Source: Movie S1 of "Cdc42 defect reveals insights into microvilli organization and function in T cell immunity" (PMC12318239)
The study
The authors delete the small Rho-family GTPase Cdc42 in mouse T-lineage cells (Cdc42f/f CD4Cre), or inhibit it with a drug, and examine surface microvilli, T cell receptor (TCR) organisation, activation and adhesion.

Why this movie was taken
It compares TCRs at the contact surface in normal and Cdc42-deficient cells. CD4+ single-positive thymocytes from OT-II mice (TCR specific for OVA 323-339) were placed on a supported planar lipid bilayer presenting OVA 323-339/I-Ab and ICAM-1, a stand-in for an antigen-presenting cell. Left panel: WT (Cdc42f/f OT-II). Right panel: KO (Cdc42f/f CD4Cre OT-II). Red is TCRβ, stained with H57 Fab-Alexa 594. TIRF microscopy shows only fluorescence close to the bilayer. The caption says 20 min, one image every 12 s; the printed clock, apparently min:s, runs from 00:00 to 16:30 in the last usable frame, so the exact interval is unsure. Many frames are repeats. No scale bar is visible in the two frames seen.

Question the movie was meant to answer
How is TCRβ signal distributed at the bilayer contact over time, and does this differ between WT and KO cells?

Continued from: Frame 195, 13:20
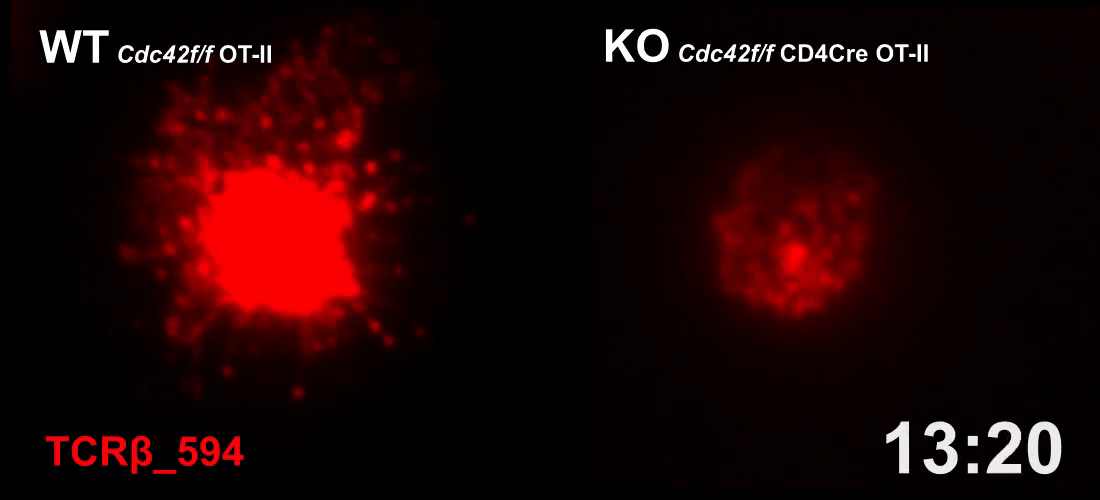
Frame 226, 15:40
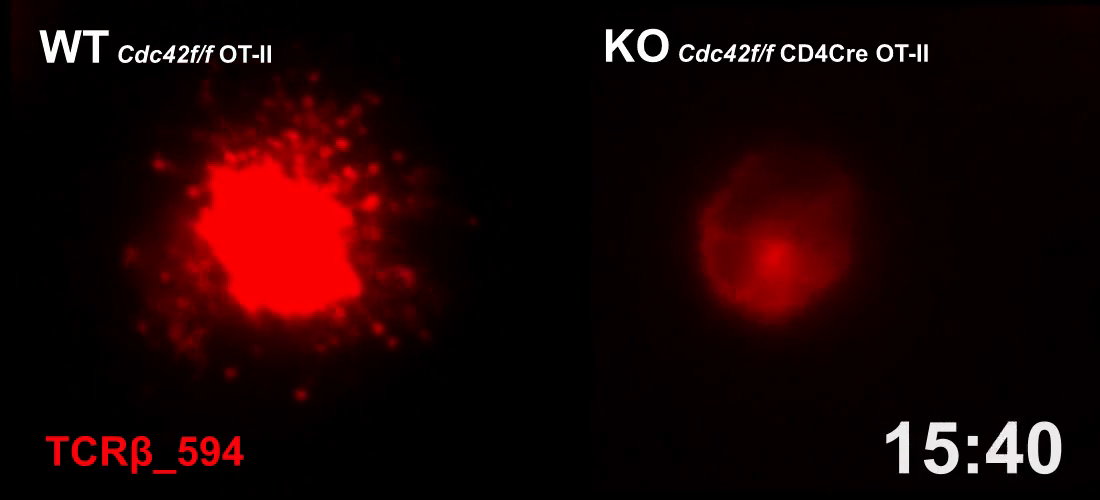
The WT cell is delivering another batch of peripheral TCRs to its cSMAC-like accumulation as it withdraws the membrane that carried them. On one side, scattered puncta crowd inward by 13:50, form a dense zone with small gaps by 14:10 and fuse with the accumulation by 14:40, while the outlying membrane there retreats. This again fits actin-driven transport combined with retraction. The accumulation swells by less than a tenth, then its opposite flank tightens, so its net area changes little. The neighbouring dim sheet shrinks more slowly, leaving discrete puncta, and by 15:40 a faint punctate sheet extends elsewhere; the margin is still cycling.

The KO cell's contact draws in by roughly a tenth and shifts sideways across the field, by cell or stage movement, while keeping its compact mid-contact focus to 15:30. At 15:40 its puncta abruptly blur into smooth signal with a soft rim, yet the total signal does not fall. Membrane lifting out of the thin TIRF layer should dim it, so a momentary loss of focus is more likely than lifting or dispersal of TCR clusters, and this moment is weak evidence about receptor organisation.

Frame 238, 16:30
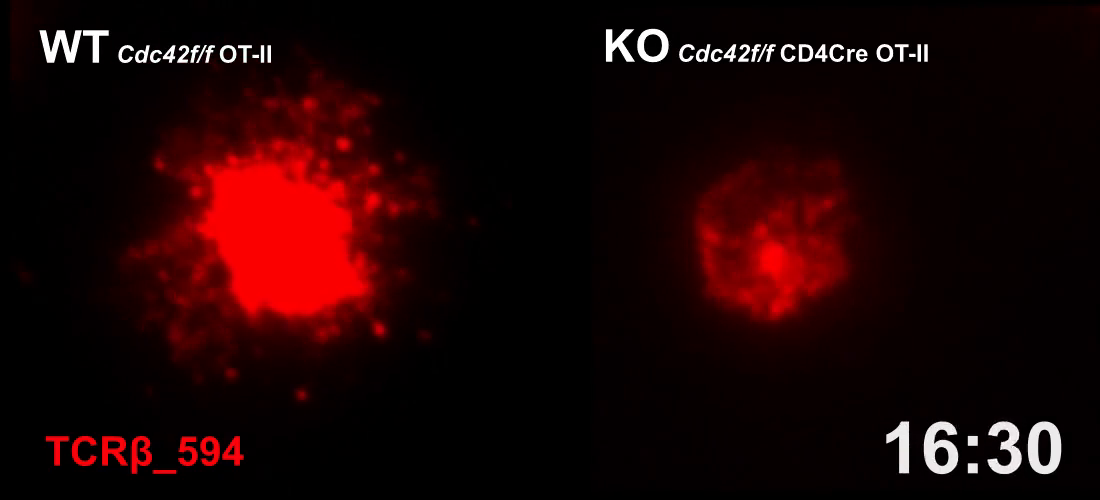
The WT cell is holding its cSMAC-like accumulation steady while its margin keeps probing the bilayer. Dim membrane with low, fairly even TCRβ spreads on two sides from 15:50 and is broader by 16:30, filling in around puncta that had stood isolated. This fits another round of actin-driven protrusion. Short teeth and puncta beside the accumulation thin or merge with its edge, so some inward delivery probably continues, but outlying puncta as a group now show little inward shift and the accumulation's area barely changes. The outermost puncta again stay fixed, as expected on anchored retraction fibres or in shed fragments.

The KO cell's TCRβ puncta are sharp again by 15:50, in much the same arrangement as before, confirming that the 15:40 blur was brief and not cluster dispersal. Its signal brightens by 16:30, but the contact is back close to its starting area. In this pair, the Cdc42-deficient cell therefore clusters TCRs into a small central focus, but spreads only weakly and for a time, and never builds a WT-like accumulation; lower TCR levels or weaker adhesion could contribute.

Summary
On this bilayer, OT-II TCRs can bind mobile peptide/I-Ab while LFA-1 binds ICAM-1. Actin-driven spreading then enlarges the contact, and actin flow, followed by dynein, is known to carry TCR microclusters inward (PMC4923147).

The WT thymocyte more than doubled its contact area by 00:20 and reached about 3.5 times its start by 01:20. Outlying TCRβ puncta then shifted inward, fastest at about 01:20–02:10, at roughly a tenth of the contact radius per minute. They joined into one off-centre accumulation by 02:10, nearly central by 03:40 and without a gap by 06:40. The contact shrank by about a third by 10:20, while its margin kept cycling to 16:30: dim sheets extended, puncta appeared in them, and as membrane withdrew, puncta merged into the accumulation (clearest at 07:30–08:20 and 13:50–14:40). Accumulation area was nearly steady after about 09:10, though saturation hides its density.

The KO thymocyte spread weakly: its contact grew by about half by 03:40, then shrank after about 08:20 to near its starting size. Two mid-contact puncta stood out by 01:20 and merged by 03:30 into a small focus that brightened by 07:00 and again by 11:20. A contact-wide blur at 15:40 was brief.

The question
In WT, TCRβ passes from coarse patches (00:00) to many puncta across a wide contact (01:20), then to a large central accumulation with sparser peripheral puncta (03:40, 11:20, 16:30). In KO, TCRβ is dim and dispersed at first (00:00–00:40), then combines a small central focus (from 03:30) with scattered and, later, marginal puncta (11:20), without comparable spreading. At 16:30 the KO focus has a near-saturated core under 2% of the WT accumulation's area.

The movie answers clearly for these two cells, but only partly for the genotypes, with one cell each. Landing time, TCR level and membrane apposition could contribute, and saturation prevents comparing receptor amounts. Times follow the printed clock, which advances about 10 s per new image; if the caption's 12 s is right, true times are a fifth longer. Microvilli are not resolved, so the movie cannot show whether they cause the difference.

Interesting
1. The KO focus forms early, as two puncta merge, but stays tiny. Cdc42 loss may limit how many receptors reach the contact or join the focus, rather than abolish gathering; incomplete Cre deletion is another possibility. The early focus is clear; the cause of its small size is uncertain. Test: image many cells at unsaturated exposure, track microclusters, verify Cdc42 loss and re-express Cdc42.

2. Outlying WT puncta stay fixed, apart from a slow drift they share, as the margin withdraws, and sheets later regrow over such ground. They may sit on retraction fibres that guide regrowth, or be shed membrane: OT-II T cells on peptide/I-Ab and ICAM-1 bilayers release TCR-bearing microvillus particles, fewer without ICAM-1 (PMC6128830). Confidence is high for their immobility, low for their identity. Test: membrane dye and F-actin imaging, photobleaching of single puncta, and ICAM-1-free bilayers.

3. The KO contact shifts by about two-fifths of its width between 00:00 and 16:30, over a third of that after 13:20. The cell may be migrating slowly because it does not form a stable, arrested synapse: the authors' Movie S3 caption reports faster KO movement in lymph nodes, and in myosin IIA-depleted T cells failed synapse assembly accompanied greater motility (PMC3421155). Confidence is low, since stage drift is possible and the WT panel itself drifts a little. Test: bilayer-fixed fiducial beads, reflection imaging of adhesion, and calcium recording to assess the stop signal.

